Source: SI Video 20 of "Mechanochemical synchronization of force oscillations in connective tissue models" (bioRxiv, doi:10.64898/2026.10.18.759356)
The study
The authors grow fibroblasts in 3D collagen, as spheroids or as small engineered tissues held between flexible posts, and measure the forces the cell collectives produce and the signals involved.

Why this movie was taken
To record tissue shape and intracellular calcium together. It shows one microtissue of human cancer-associated fibroblasts from a rectal adenocarcinoma (about 300 cells per tissue in this system) in collagen I, suspended between the tips of two T-shaped PDMS cantilevers at left and right; inward cantilever bending reports contractile force. No drug treatment is stated. Three stacked panels show the same field: top, brightfield; middle, calcium dye Fluo-4 (2 µM, grey, brighter when calcium is higher); bottom, frame-to-frame change in the calcium signal, labelled as increase (dark purple background, other colours mark increases; no colour scale shown). There are 61 frames; the clock runs 00:00 to 05:00, apparently min:s, so about 5 s per frame. Scale bar 50 µm.

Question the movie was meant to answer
Does calcium in the microtissue change over time, where and when, and how does any change relate to tissue or cantilever movement?

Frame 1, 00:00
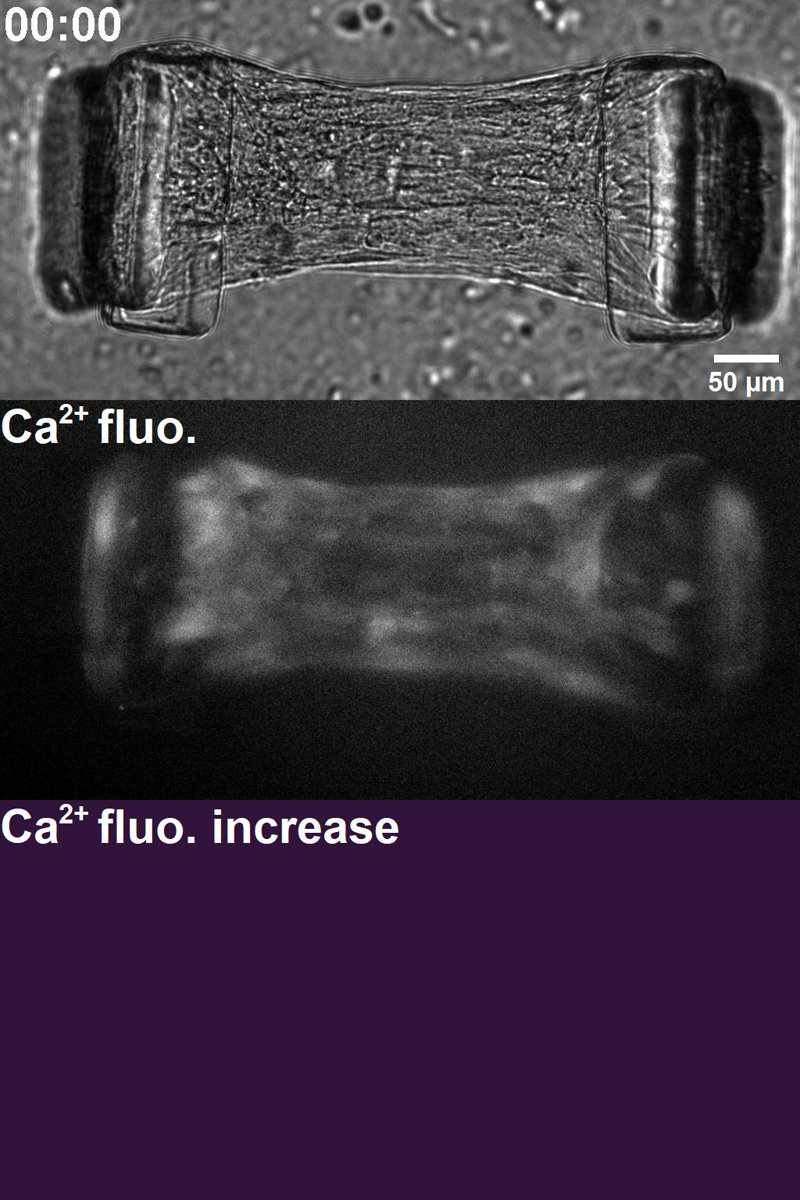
Some 300 cancer-associated fibroblasts and the collagen I they have compacted form a strap pulled tight between two flexible posts. Its long free edges bow inward and its texture runs from post to post, as expected when cells align and pull along the axis the posts hold fixed. In fibroblasts generally, myosin II pulling on actin bundles makes this force, and integrin adhesions pass it to the collagen and so to the posts, whose bending balances it. Calcium is one control on that motor: released from the endoplasmic reticulum or entering through membrane channels, it binds calmodulin and activates myosin light-chain kinase, while Rho/ROCK signalling can sustain tension without a calcium rise. Stretch-activated channels could also let tension feed back on calcium.

The movie asks whether calcium here is steady or pulsed, whether cells act alone or together, and whether the posts move with it. At the start the tissue already looks contracted, although one frame cannot give the force. Fluo-4 is dim and patchy, with elongated brighter patches, probably cells or small groups, along the edges, near the posts and behind the first post; tissue thickness and dye loading could also cause this unevenness. The increase map is empty, even over these bright patches, so it does not yet show that calcium is quiet.

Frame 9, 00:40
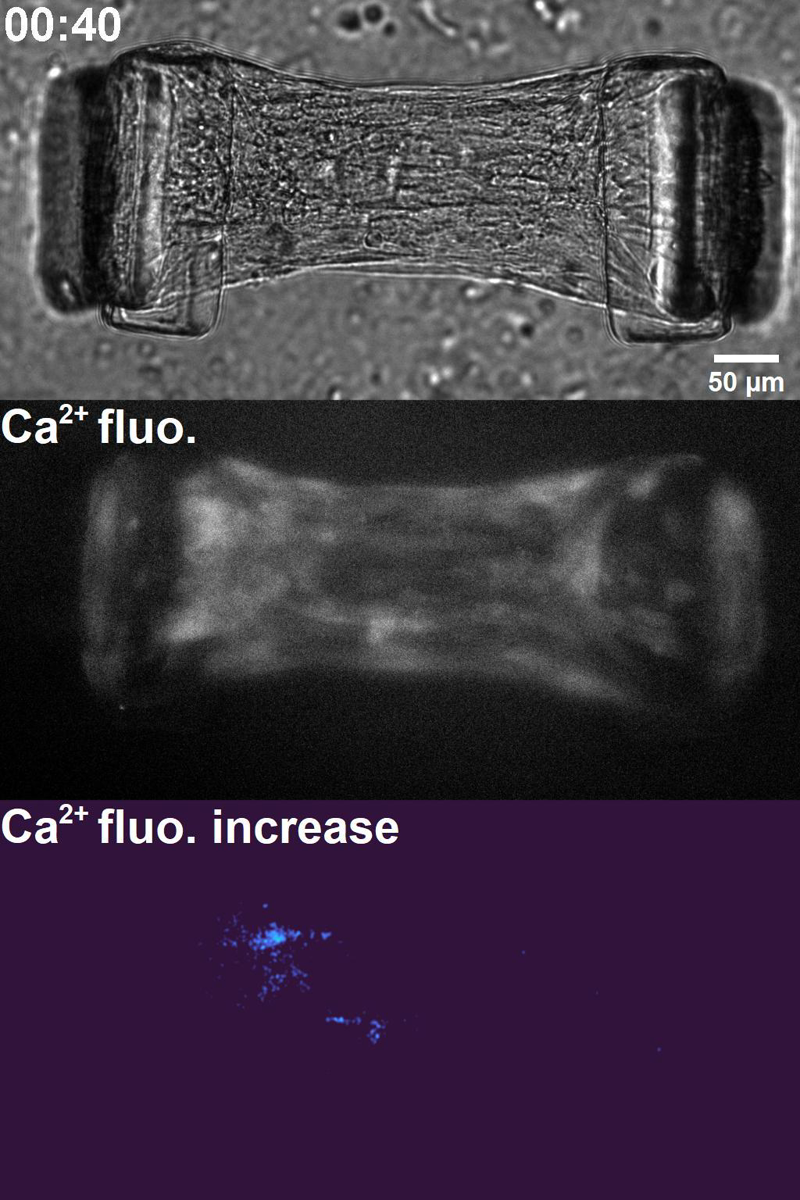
Calcium is pulsed and local, and the tissue begins to shorten shortly after the first pulse. At one free edge beside one post, here called the first edge and first post, Fluo-4 rises from 00:05. The focus nearer the post peaks at 00:10 and one about 45 µm farther along peaks 5 s later, either neighbouring cells or two parts of one long cell. The first stays high until about 00:30, and both are near baseline by 00:40. A rise and fall over tens of seconds suits store release followed by pumping back, although channel entry could contribute.

Weaker rises then appear deeper, reaching a thin, axis-aligned process toward mid-tissue by 00:40. This order suggests a relay through gap junctions, ATP or local pulling, but independent firing would look similar. Behind the first post, Fluo-4 falls by about a third within 20 s of the start, so those cells were probably ending a pulse already; the edge need not be the origin.

The gap between the posts is steady until about 00:20, then narrows by about 0.3 µm by 00:40, and tissue beside the first post shortens most. Calcium-driven myosin activity is a likely cause, but timing alone does not prove it.

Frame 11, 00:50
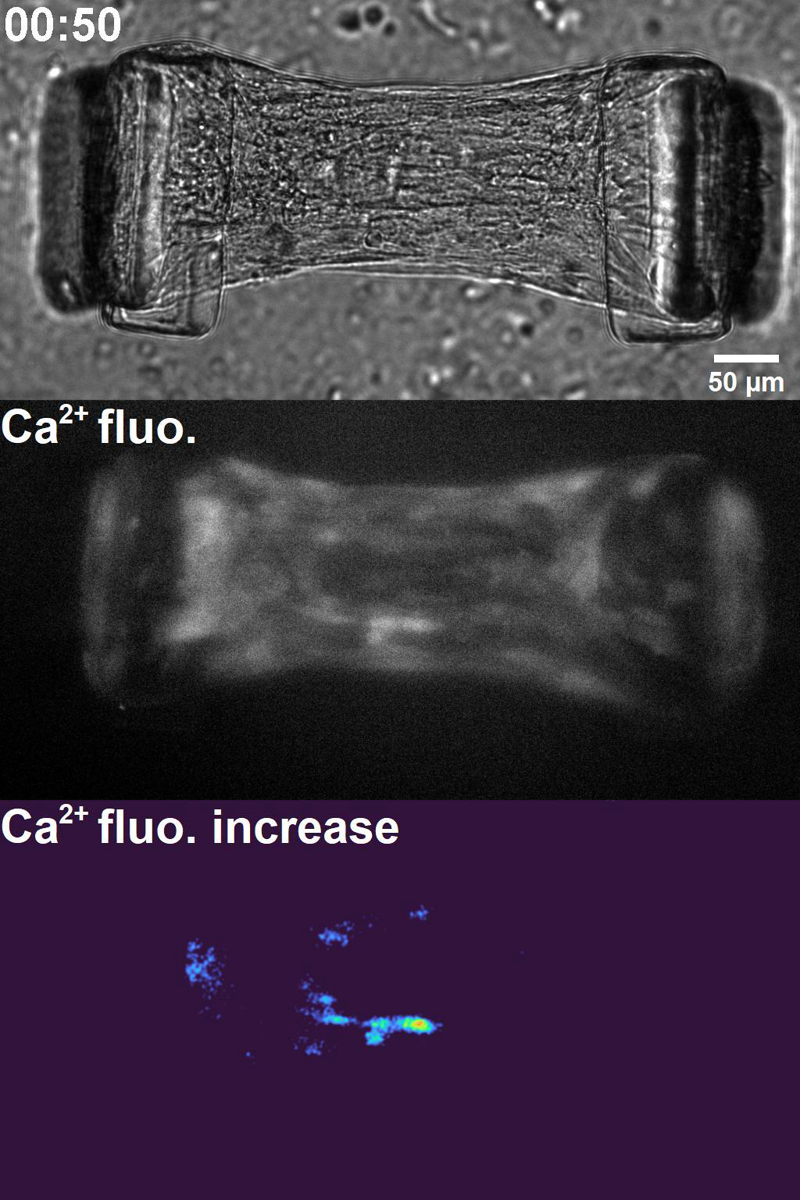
Calcium now rises strongly in a thin, axis-aligned strand near mid-tissue, while the cells that rose earlier near the first post are already back near rest. At 00:45 the highest calcium lies at the strand's end nearer that post; by 00:50 it lies about 65 µm farther along, and Fluo-4 brightens along the strand. That shift, roughly 13 µm/s, fits a calcium wave in which released calcium triggers store release from neighbouring IP3 receptors, within one very long fibroblast or through a few cells joined end to end. The far end was already rising weakly at 00:45, however, so staggered firing is also possible at one image per 5 s.

Weaker rises beside the first post and in the half nearer the first free edge are separate from the strand, so activity has several sites, although its overall position is moving inward.

The pull continues to grow: the posts are now about 0.5 µm closer than at the start. Most of this comes from tissue beside the first post, where calcium rose first, while tissue near the far post is, if anything, slightly stretched. An active segment dragging on a still passive one would produce this pattern.

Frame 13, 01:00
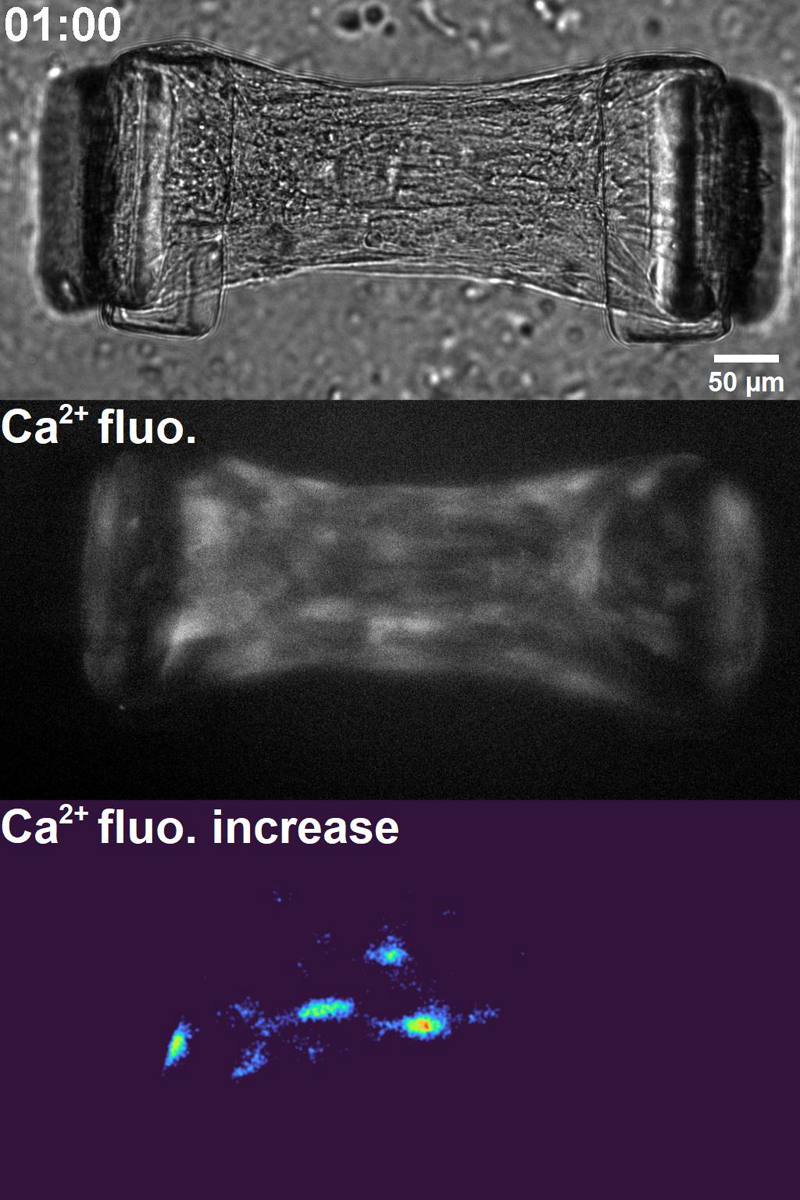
Calcium activity spreads to more cells, in a broad zone that is leaving the first post. The mid-tissue strand reaches its highest Fluo-4 at 00:55 and is only slightly lower at 01:00, with a faint rise beyond it toward the far post. The fast wave within the strand has therefore largely stopped, perhaps at a cell boundary, while calcium stays raised behind it. The map marks Fluo-4 above each spot's usual level, so a persistent signal means calcium still high rather than still climbing.

By 01:00 a neighbouring axis-aligned segment nearer the first post brightens, as does an oblique process at that post's corner on the opposite-edge side. In the half nearer the first edge, a separate rise shifts about 50 µm toward the far post after 00:55. Staggered, loosely coupled firing fits best, with gap junctions or ATP possibly linking neighbours.

Pull grows faster as more cells join: the posts have now approached by about 0.8 µm, half as much again as at 00:50. In cultured myofibroblasts, calcium oscillations go with small subcellular contractions (PMC3653915); here many such pulls may add up.

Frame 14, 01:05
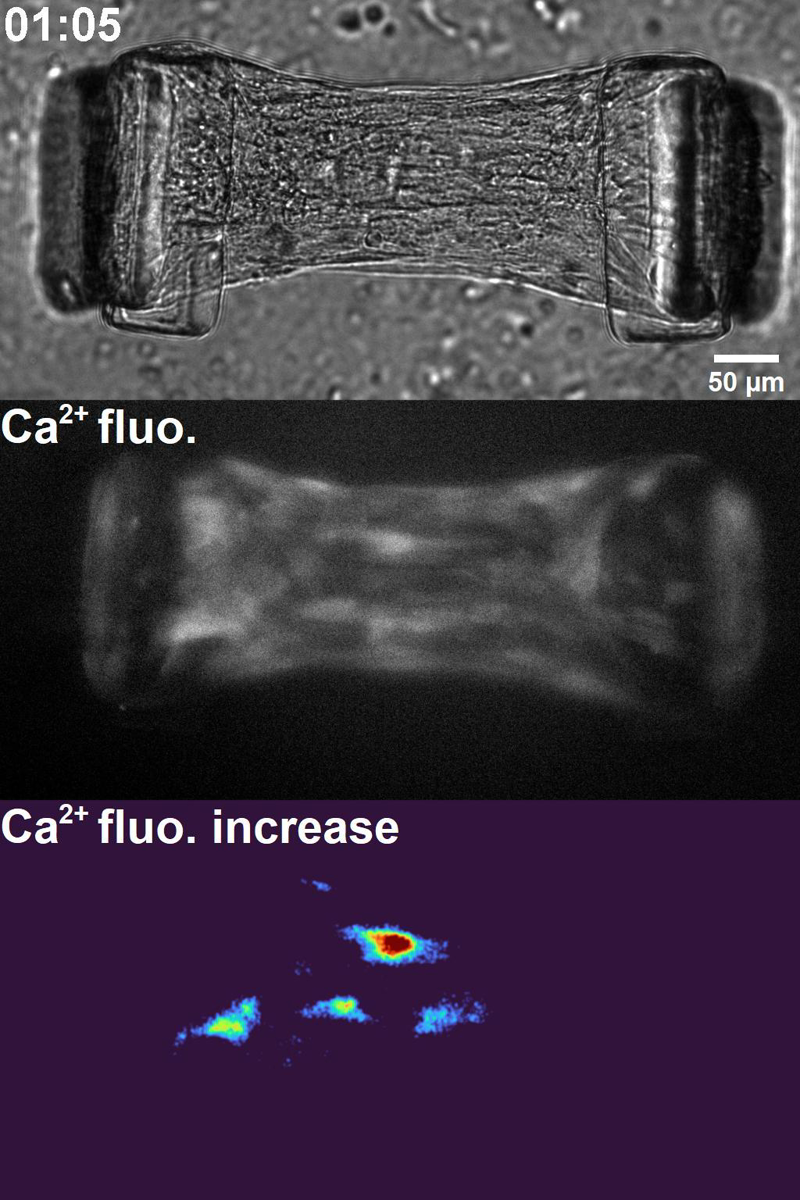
A cell in the half of the tissue nearer the first edge now fires strongly, turning the rise seen there at 01:00 into the strongest signal in the tissue. Its Fluo-4 brightens as a tapered, axis-aligned patch about 80 µm long, probably one stretched fibroblast. Growth from weak to strong within about 5 s suits regenerative store release, in which calcium sensitises neighbouring IP3 receptors, though channel entry could add to it.

At the first post's corner, calcium peaks about 45 µm inward of the oblique process that peaked 5 s earlier. At roughly 9 µm/s this fits a wave within a cell or into the next one, though staggered firing remains possible. The mid-tissue strand now stands only weakly above rest, slightly farther toward the far post, and its former peak is dimmer, so release there is giving way to clearance.

The posts continue their smooth approach, now about 1 µm in total, with no separate jerk when this cell fires. One cell is a small part of a strap of some 300, and myosin activation and stretching of collagen would both smooth its pull over time.

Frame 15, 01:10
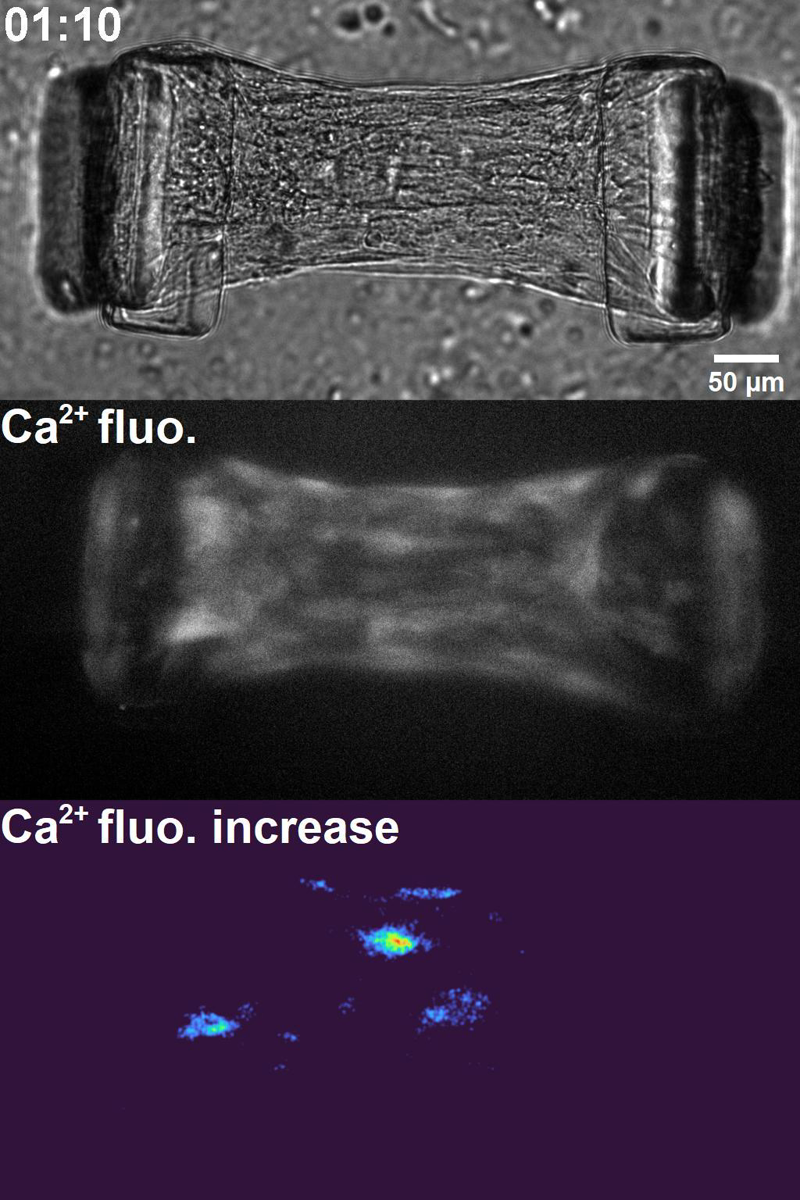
The strongly firing cell is already clearing its calcium: its tapered Fluo-4 patch loses about a third of its rise within 5 s, probably as SERCA pumps refill the endoplasmic reticulum and plasma-membrane pumps export the rest. The mid-tissue segment nearer the first post falls faster and is almost gone from the map. The firing cell still shows there because its calcium, though falling, remains above rest.

At the first post's corner, the inner rise shrinks and its peak lies slightly back toward the post, so the inward spread has not continued; a brief, local pulse fits better. A thin, weak rise about 45 µm long appears along the first free edge, farther from the first post than the 00:05 site, perhaps an edge fibroblast starting to fire, whether independently or prompted by the cell beside it.

Contraction is now near its fastest, with the posts closing at about 0.04 µm/s and about 1.2 µm closer than at the start. The tissue is therefore shortening while individual pulses have already begun to fade: calcium gives a brief trigger, and cross-bridge work probably outlasts it.

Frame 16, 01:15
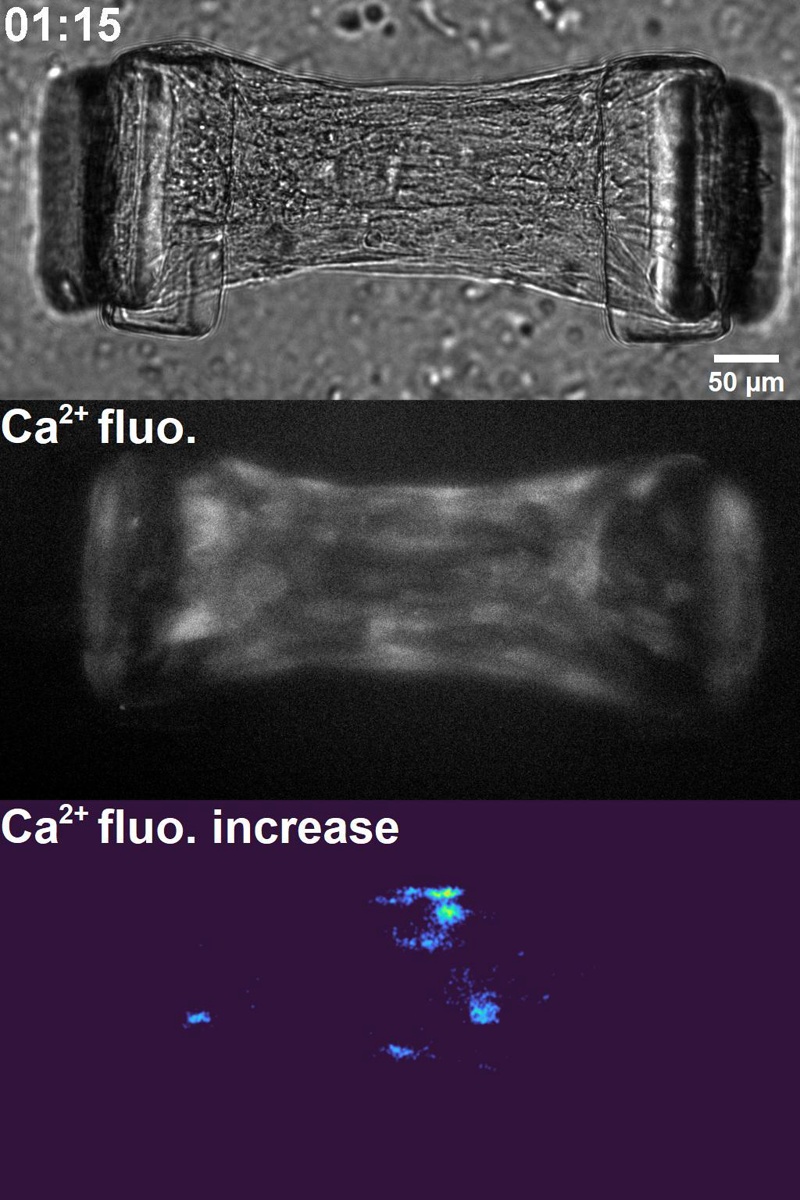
Calcium activity now moves outward to the first free edge as the cell that fired at 01:05 finishes clearing. That cell's Fluo-4 patch has faded further and only a weak, broken signal remains there, while the thin rise along the edge strengthens, most at its end toward the far post. A new focus appears between the two, about 45 µm from the former peak. This closeness in space and time favours signalling between neighbours, by IP3 or calcium through gap junctions or by released ATP. But the edge was already rising weakly at 01:10, before the focus between them, so a simple cell-to-edge wave does not fit; independent firing remains possible.

In the mid-tissue strand the weak rise becomes more compact and lies about 40 µm closer to the far post, and a faint new rise starts near the opposite edge. The first-post corner quiets. Across the tissue, the centre of activity has thus moved toward the far post since 01:05.

The posts continue inward at about the same rate, about 1.3 µm closer than at the start. Most shortening remains in the part of the tissue beside the first post, where calcium is already falling.

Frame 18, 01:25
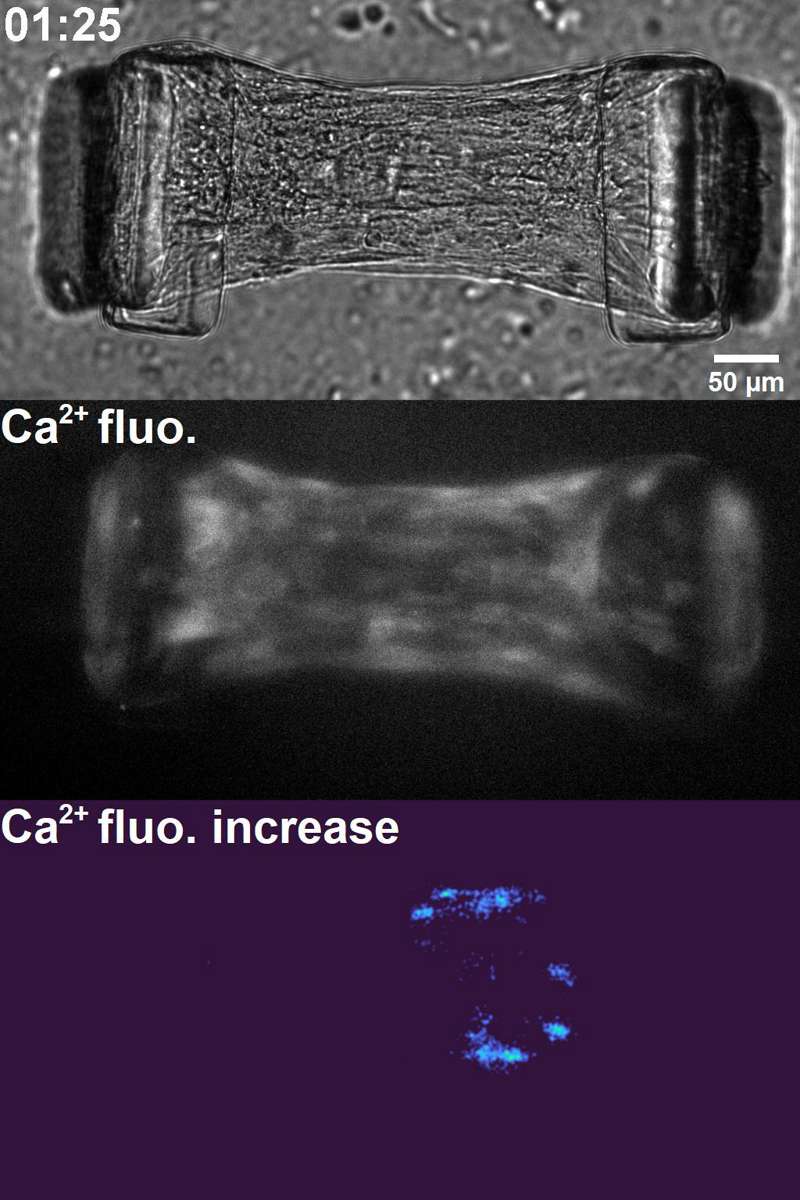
Calcium activity shifts into the half of the tissue nearer the far post, while the cells that fired at the first post's corner fall quiet. The focus inside the first edge peaks at 01:20, about 20 µm closer to the first post than the preceding edge rise, and is weak by 01:25. The edge itself lights up again at 01:25, now about 40 µm toward the far post, so local spread does not follow one simple path even though the whole zone of activity does.

The mid-tissue rise nearly vanishes at 01:20 before a compact rise appears about 70 µm farther on at 01:25. A second cell firing after a delay fits this gap, whether prompted by its neighbour or independent. Along the opposite edge, weak activity at 01:20 grows by 01:25 as Fluo-4 brightens slightly, probably as another edge fibroblast fires. Both edges are now active at a similar distance from the posts, which suits a ragged front crossing the tissue, although no continuous front links them.

The posts are now about 1.7 µm closer than at the start, and the far post is leaning in almost as much as the first. Tension made beside the first post is thus reaching the far post while cells nearest it remain mostly quiet.

